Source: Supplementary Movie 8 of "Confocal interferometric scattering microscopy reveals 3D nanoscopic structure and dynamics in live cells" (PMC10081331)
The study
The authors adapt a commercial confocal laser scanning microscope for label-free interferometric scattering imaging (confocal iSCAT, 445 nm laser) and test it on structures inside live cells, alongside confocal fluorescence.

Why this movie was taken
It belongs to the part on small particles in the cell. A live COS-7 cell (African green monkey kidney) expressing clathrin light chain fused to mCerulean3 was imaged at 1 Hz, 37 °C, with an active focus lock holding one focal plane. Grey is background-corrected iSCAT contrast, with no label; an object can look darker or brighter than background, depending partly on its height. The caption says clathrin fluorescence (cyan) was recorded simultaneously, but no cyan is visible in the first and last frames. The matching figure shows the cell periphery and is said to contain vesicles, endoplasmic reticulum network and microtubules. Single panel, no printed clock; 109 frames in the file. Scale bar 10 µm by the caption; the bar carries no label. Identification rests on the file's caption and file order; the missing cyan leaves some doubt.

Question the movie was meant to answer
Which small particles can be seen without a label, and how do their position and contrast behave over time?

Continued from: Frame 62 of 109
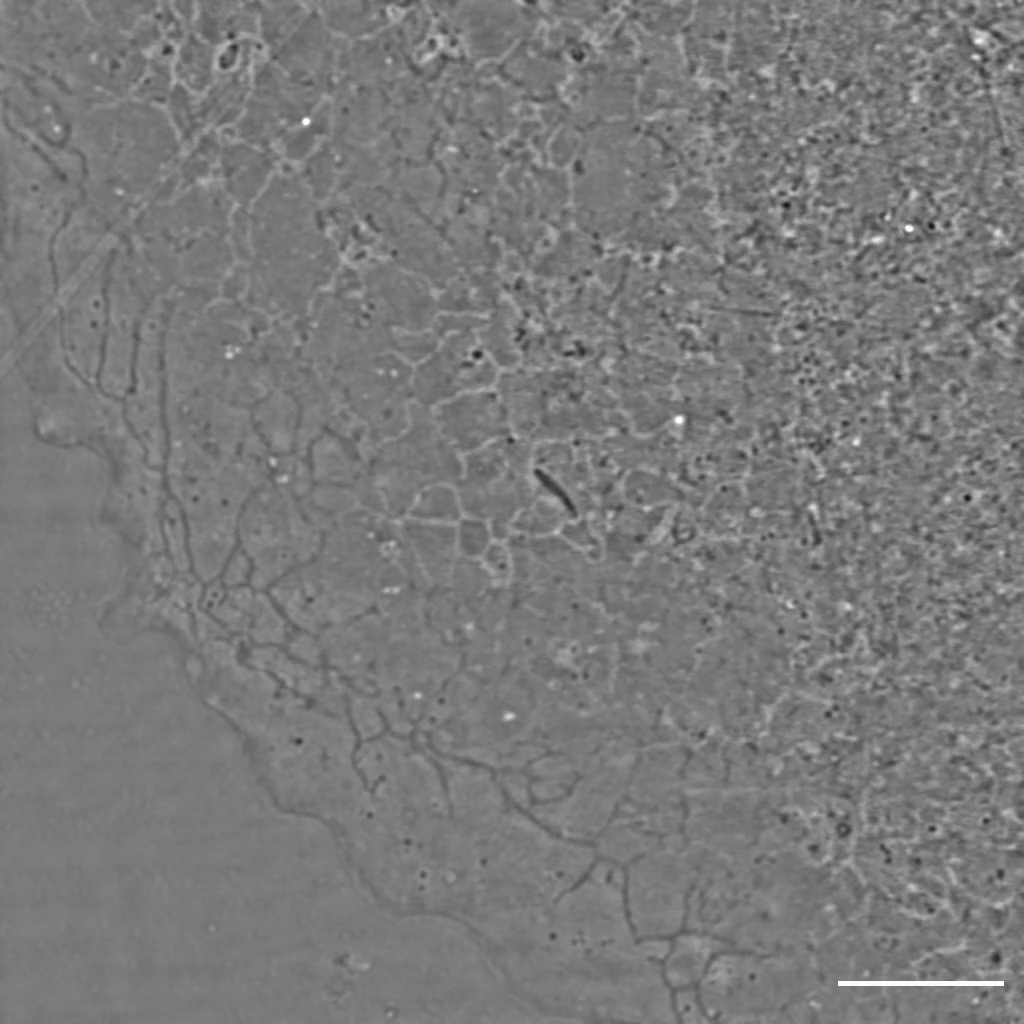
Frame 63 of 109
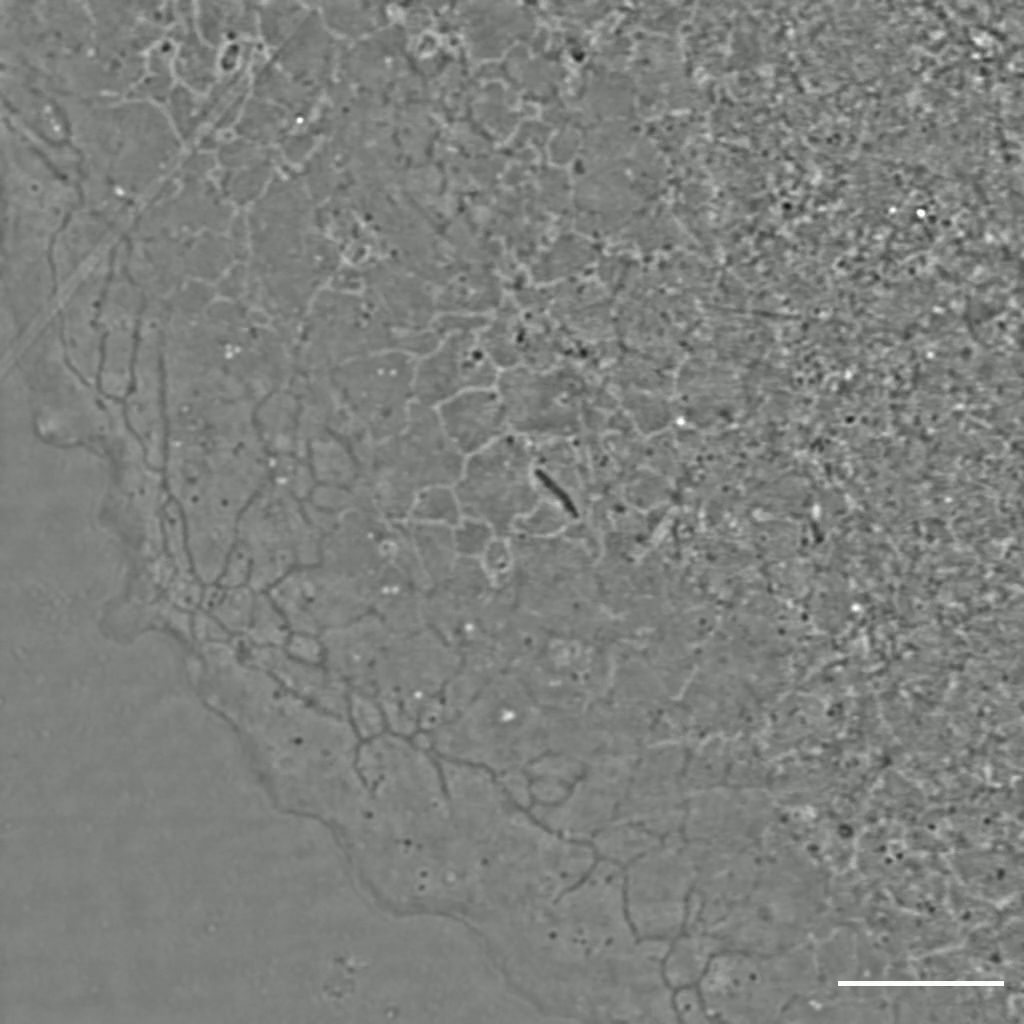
Single organelles in the crowded interior keep changing contrast within this second while their neighbours stay steady, which again points to local motion rather than a focus shift. A faint speck becomes a compact bright vesicle about 0.5 µm away, probably by changing height. A dark ring nearer the margin loses most of its pale centre in place, while dark particles beside it barely change. Other bright vesicles shift by one or two micrometres, too far to match them securely.

One short interior rod keeps a bright end and a dark end that move together by about 0.3 µm. A single tilted organelle spanning two heights, perhaps a small mitochondrion, would look like this, though a vesicle attached to a rod would too.

The ER redraws again: the loop beneath the central rod opens, while a small closed polygon becomes clear in the margin, by fusion or by tilting into focus. The rod itself stays fixed.

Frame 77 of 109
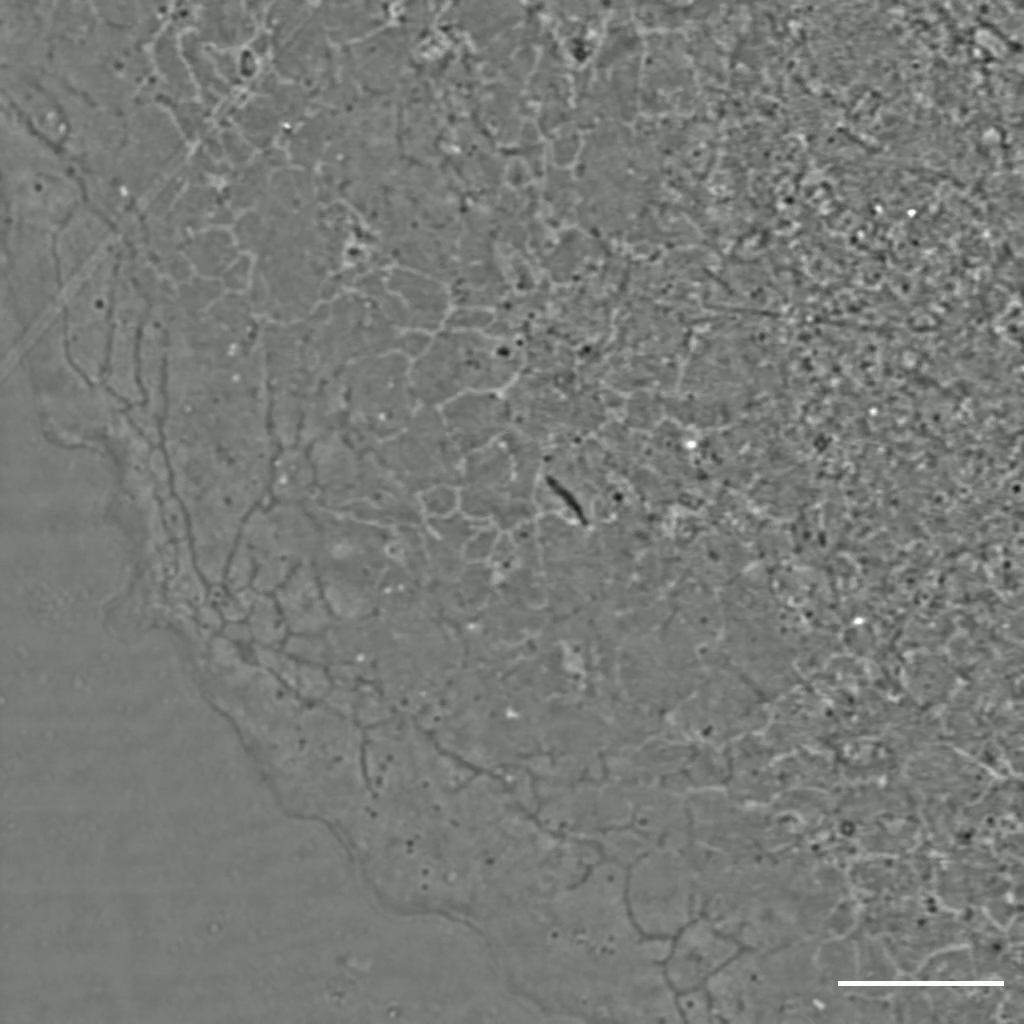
The ER thins out and reconnects at the margin, where several closed polygons and a rounded loop lose their sides. The free-ended branch near them disappears in the second half of the interval, while a larger polygon farther along gains an angular corner. Retraction and junction sliding probably act together, though tubules leaving focus would also look lost.

The central rod keeps its length and narrow shape, apart from one end kinking and thickening for about a second, and creeps about 0.7 µm inward. My earlier view of it as fixed therefore held only over shorter intervals. Slow transport or local cytoplasmic drift would fit.

The bright vesicle beside the network wanders about 1.5 µm in five seconds, shifts another 0.8 µm while briefly dimming and blurring, then brightens again. This favours a loose tether or short motor-driven steps with a height change over rigid anchoring. Deeper in, bright vesicles repeatedly brighten and fade, making individual paths uncertain; the tilted two-ended rod loses its distinct bright end within about five seconds. The straight filament persists, with no vesicle clearly following it.

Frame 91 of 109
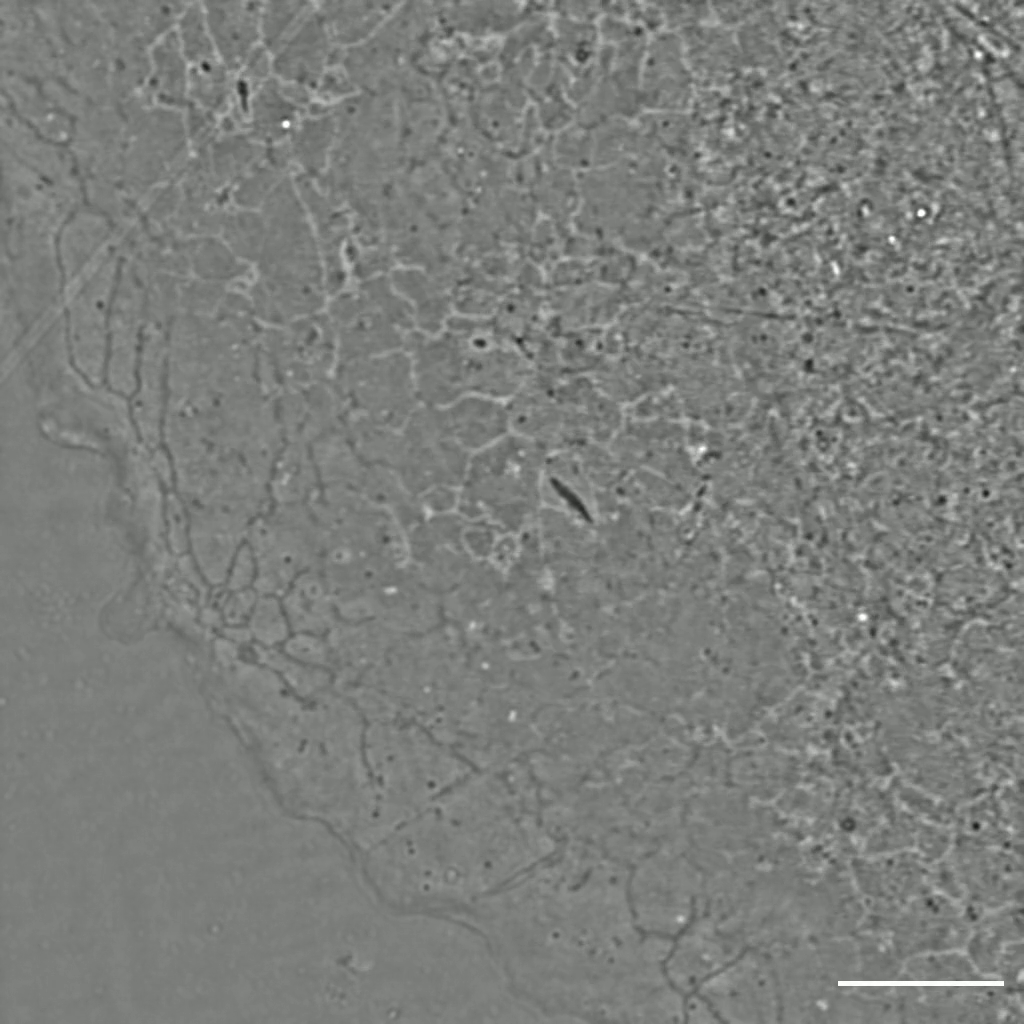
The organelle in the upper margin repeats what the central rod did earlier. It keeps an oval ring form for about nine seconds, then within three becomes a solid, elongated dark body about 1.5 µm away, amid ER tubules. The central rod briefly does the opposite: early in the interval it shortens from about 3.7 to 2.9 µm and opens into a broader body with a pale centre, then is slim again within about two seconds, while barely moving overall. So quick a return favours a ringed or flat body rolling between face-on and edge-on over lasting reshaping, although a flexible mitochondrion could do both.

The ER gains a branch more than 8 µm long in mid-network late in the interval, while a long dark tubule near the margin loses its outer half, by extension and retraction or by moving through focus. The bright vesicle beside the network dims early, then stays within 0.5 µm as ER loops rebuild around it, which renews the case for tethering.

Deeper in, one bright vesicle also holds within about 0.5 µm throughout. Another probably creeps 1.8 µm in seven seconds before vanishing, perhaps transported, then changing height. A rounded lobe of the cell edge about 3 µm wide, already outlined before, becomes easier to see without clear outward growth.

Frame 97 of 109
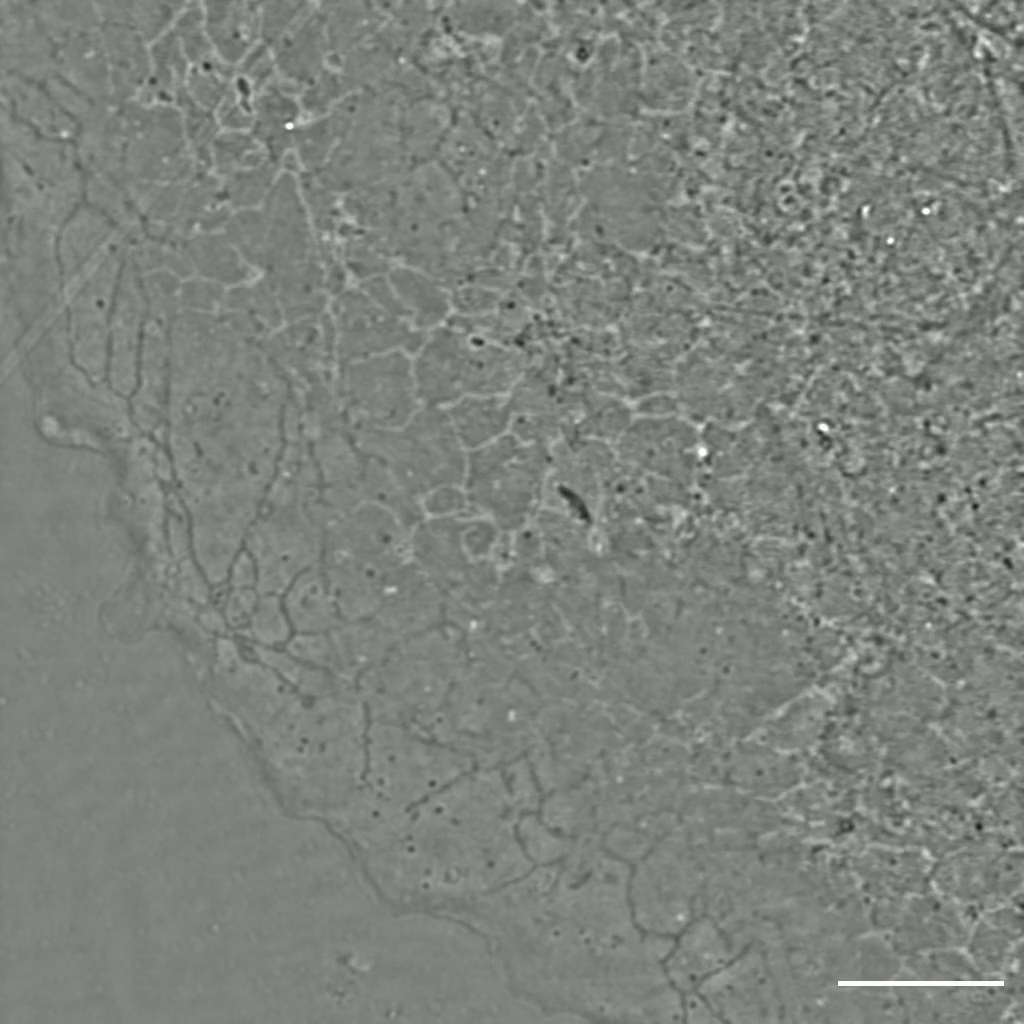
The bright vesicle beside the network now sits where an ER tubule comes down to meet it, and it stays within about 0.3 µm while brightening, briefly dimming and recovering. Steady contact fits tethering with small height changes, though touching does not prove attachment. The nearby dark rod shortens from about 3.5 to 2.9 µm, mostly between two and four seconds in, so its shape was not final. A mitochondrion contracting or tilting out of focus would both fit.

Deeper in, a compact bright vesicle appears within one second beside a standing cluster of dark particles, then moves about 1 µm. It was probably already there and changed height, although arrival is possible. An elongated bright neighbour fades over the last three seconds while two others hold position. The long-lived straight filament also weakens at the end, probably by shifting slightly in height.

Near the margin, the ER forms a new closed polygon as a neighbouring straight tubule shortens by 2–3 µm, consistent with fusion and retraction or tubules passing through focus. The rounded edge lobe persists.

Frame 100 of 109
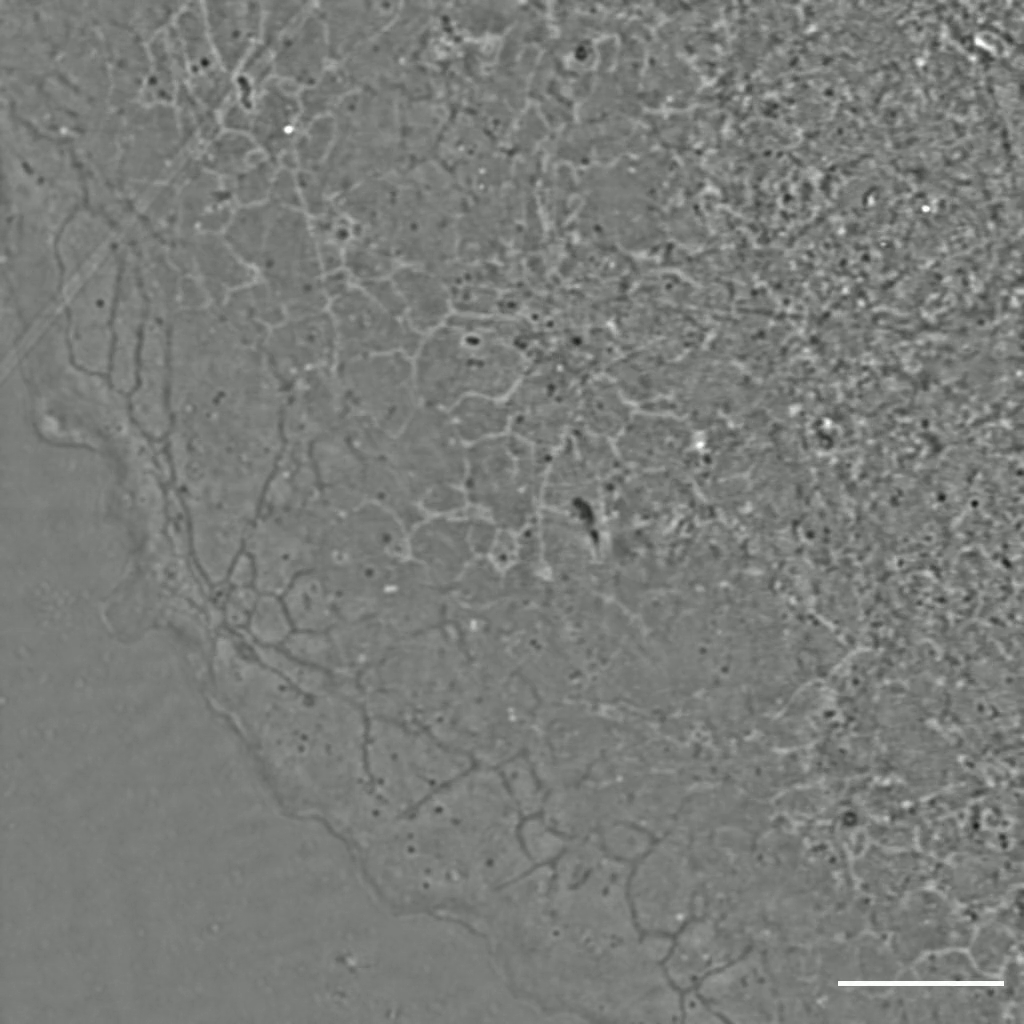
The dark rod in the central ER network reverses part of its earlier change: it swivels to a steeper angle mostly in the first second, and one end swells into a head with a narrow tail. This reversibility weakens the idea of a finished shape change and fits a pleomorphic mitochondrion or a flat organelle rolling about its axis. The ER polygons around it also redraw, so local pulling could contribute.

The bright vesicle beside the network stays within about 0.5 µm after the ER tubule above it retracts or leaves focus, so that contact is probably not its only restraint.

Deeper in, the vesicle beside the dark cluster vanishes for two seconds and then reappears with a dark surround almost in place, favouring a height change over departure and arrival. Another dims to a tiny ring within a second, while its bright neighbour barely changes. The straight filament regains contrast, consistent with a small height shift rather than disassembly. The marginal ER and edge lobe largely persist.

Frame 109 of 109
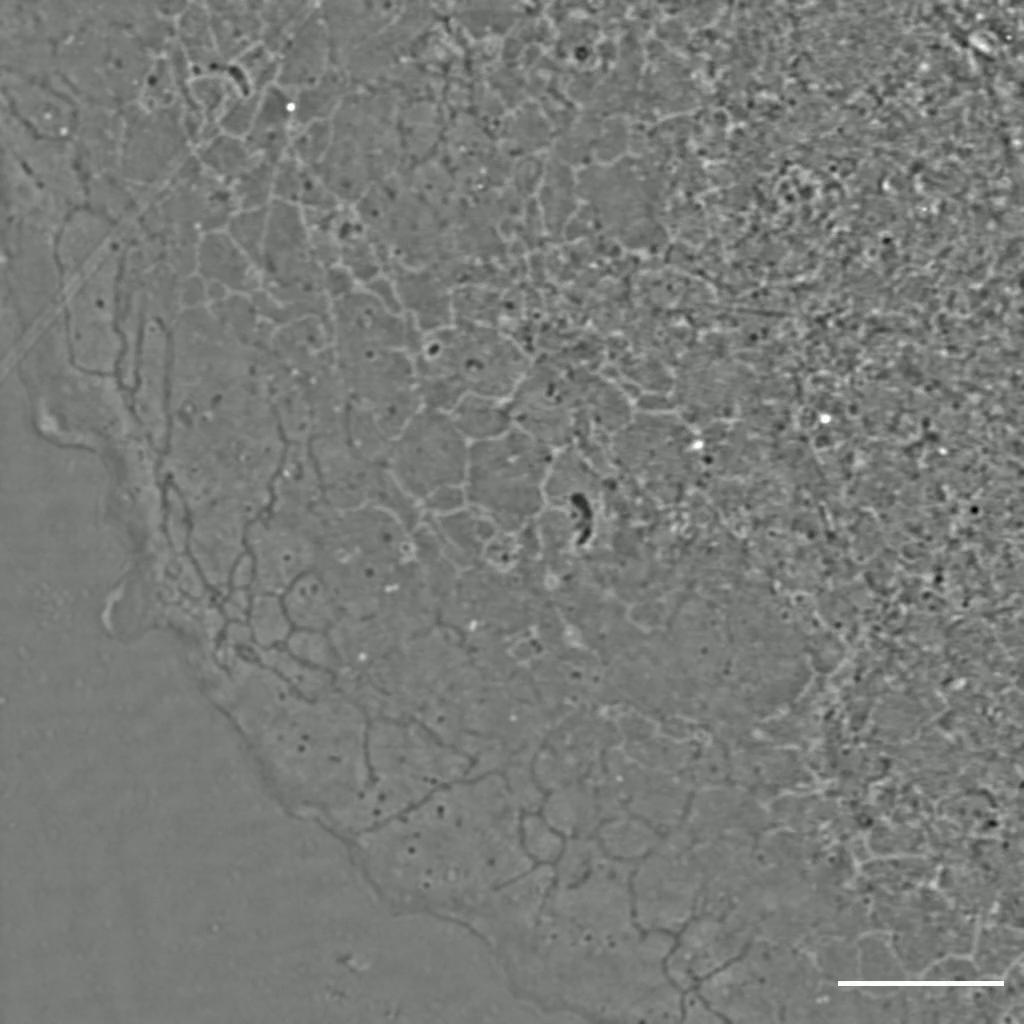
The organelles keep moving and tilting, while the bright vesicle beside the network stays confined as an ER tubule reaches it again. A dark-centred vesicle in the central network probably travels about 2.4 µm toward the margin in five seconds, then stops, which fits a short motor-driven run.

Deeper in, three bright vesicles fade within the last three seconds and one leaves a dark spot almost in place, favouring height change over departure. The vesicle by the dark cluster vanishes, then returns and stays bright, so they do not dim together.

The central dark rod bends into a comma shape at about 3 µm long, late in the interval, and the upper-margin body becomes a curved rod. Bending favours flexible mitochondria over rigid flat bodies, without proving it.

A marginal ER tubule lengthens about 3 µm to the cell edge, probably by extension. The edge lobe gains a bright rim, perhaps by lifting or thickening. Without clathrin signal here, contrast alone still cannot identify the particles.

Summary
The thin margin of this COS-7 cell contains a network of tubules, almost certainly ER, that keeps rebuilding while much of the cell edge holds its position. The first 11 frames show one held moment, so the recorded motion spans about 98 s, from frame 11 to frame 109. Tubules lengthen, lose branches, and open or close polygons within seconds, probably through motor pulling, retraction and fusion. Movement through the focal plane could imitate some of these changes.

Small particles behave differently from one another. Deep vesicles brighten, fade or become ringed within a second (frames 12–21 and repeatedly later), a few particles make runs of about 2 µm (frames 21–27 and 100–105), and one vesicle beside the ER wanders slowly.

A large central organelle goes from ring to tadpole (frames 44–45) and rod about 3.6 µm long (by frame 50), opens again with a pale centre for about two seconds (frames 80–81), and ends as a comma, drifting about 4 µm inward overall. An upper-margin body also changes from ring to rod (frames 85–88). An edge lobe is outlined from the start; late on, its outer rim brightens (from about frame 99) without clear outward growth.

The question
The movie answers partly. Without a label it shows compact bright and dark vesicle-like particles, ringed bodies, short rods, ER tubules and a straight filament. Some particles stay within about 0.5 µm for many seconds, others creep or run 1–2 µm, and some change between bright, dark and ringed almost in place (frames 14–21, 44–45, 97–109). Neighbours often stay steady, so small height changes or turning fit better than a whole-field focus shift.

Identity is mostly unresolved. Clathrin is shown from a single moment (frames 5–10), so no clathrin dynamics can be read. At that moment about two thirds of some 260 clathrin puncta cover a dark spot, against under a third of nearby positions, while many dark and bright particles carry none. Clathrin structures are therefore mostly dark here, but darkness does not identify them. The interior filament keeps its line within about 0.1–0.2 µm throughout, and a straight band nearly 1 µm wide crosses the margin unchanged; such stability suits actin bundles, or for the band a feature of the glass, but neither is identified. Microtubules are not established, and many deep particles cannot be tracked.

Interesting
First, the central and upper-margin bodies turn from rings into rods, and the central rod reopens and closes within about two seconds. Another upper-margin body goes from spindle to a spot with a small ring and back to a spindle (frames 19–24). These could be curled mitochondria that bend and straighten, or flat or ringed organelles tipping edge-on. Uncoupled mitochondria take up to minutes to become rings (PMC5762872), so tipping or uncurling is likelier than swelling. I am confident of the changes in outline, but only low to moderately confident that they are mitochondria. A mitochondrial dye with fast z-stacks would separate these.

Second, one bright vesicle stays beside ER loops that rebuild around it, moving only about 2.5 µm net, half of that in a single one-second jump (frames 24–25). This could mean loose ER tethering or crowding. In other cells an ER tether, SNX19, reduces endolysosome motility (PMC8316374), but no tether is labelled here; my confidence in tethering is low to moderate. Labelling ER and endosomes, then disrupting such tethers, would test it.

Third, several deep vesicles fade nearly together around frames 20–21 and again at frames 107–109, while others stay bright. Local cytoplasmic flow or membrane movement could shift their heights; confidence is low, because coincidence is possible. Three-dimensional tracking, with and without myosin inhibition, would test it.

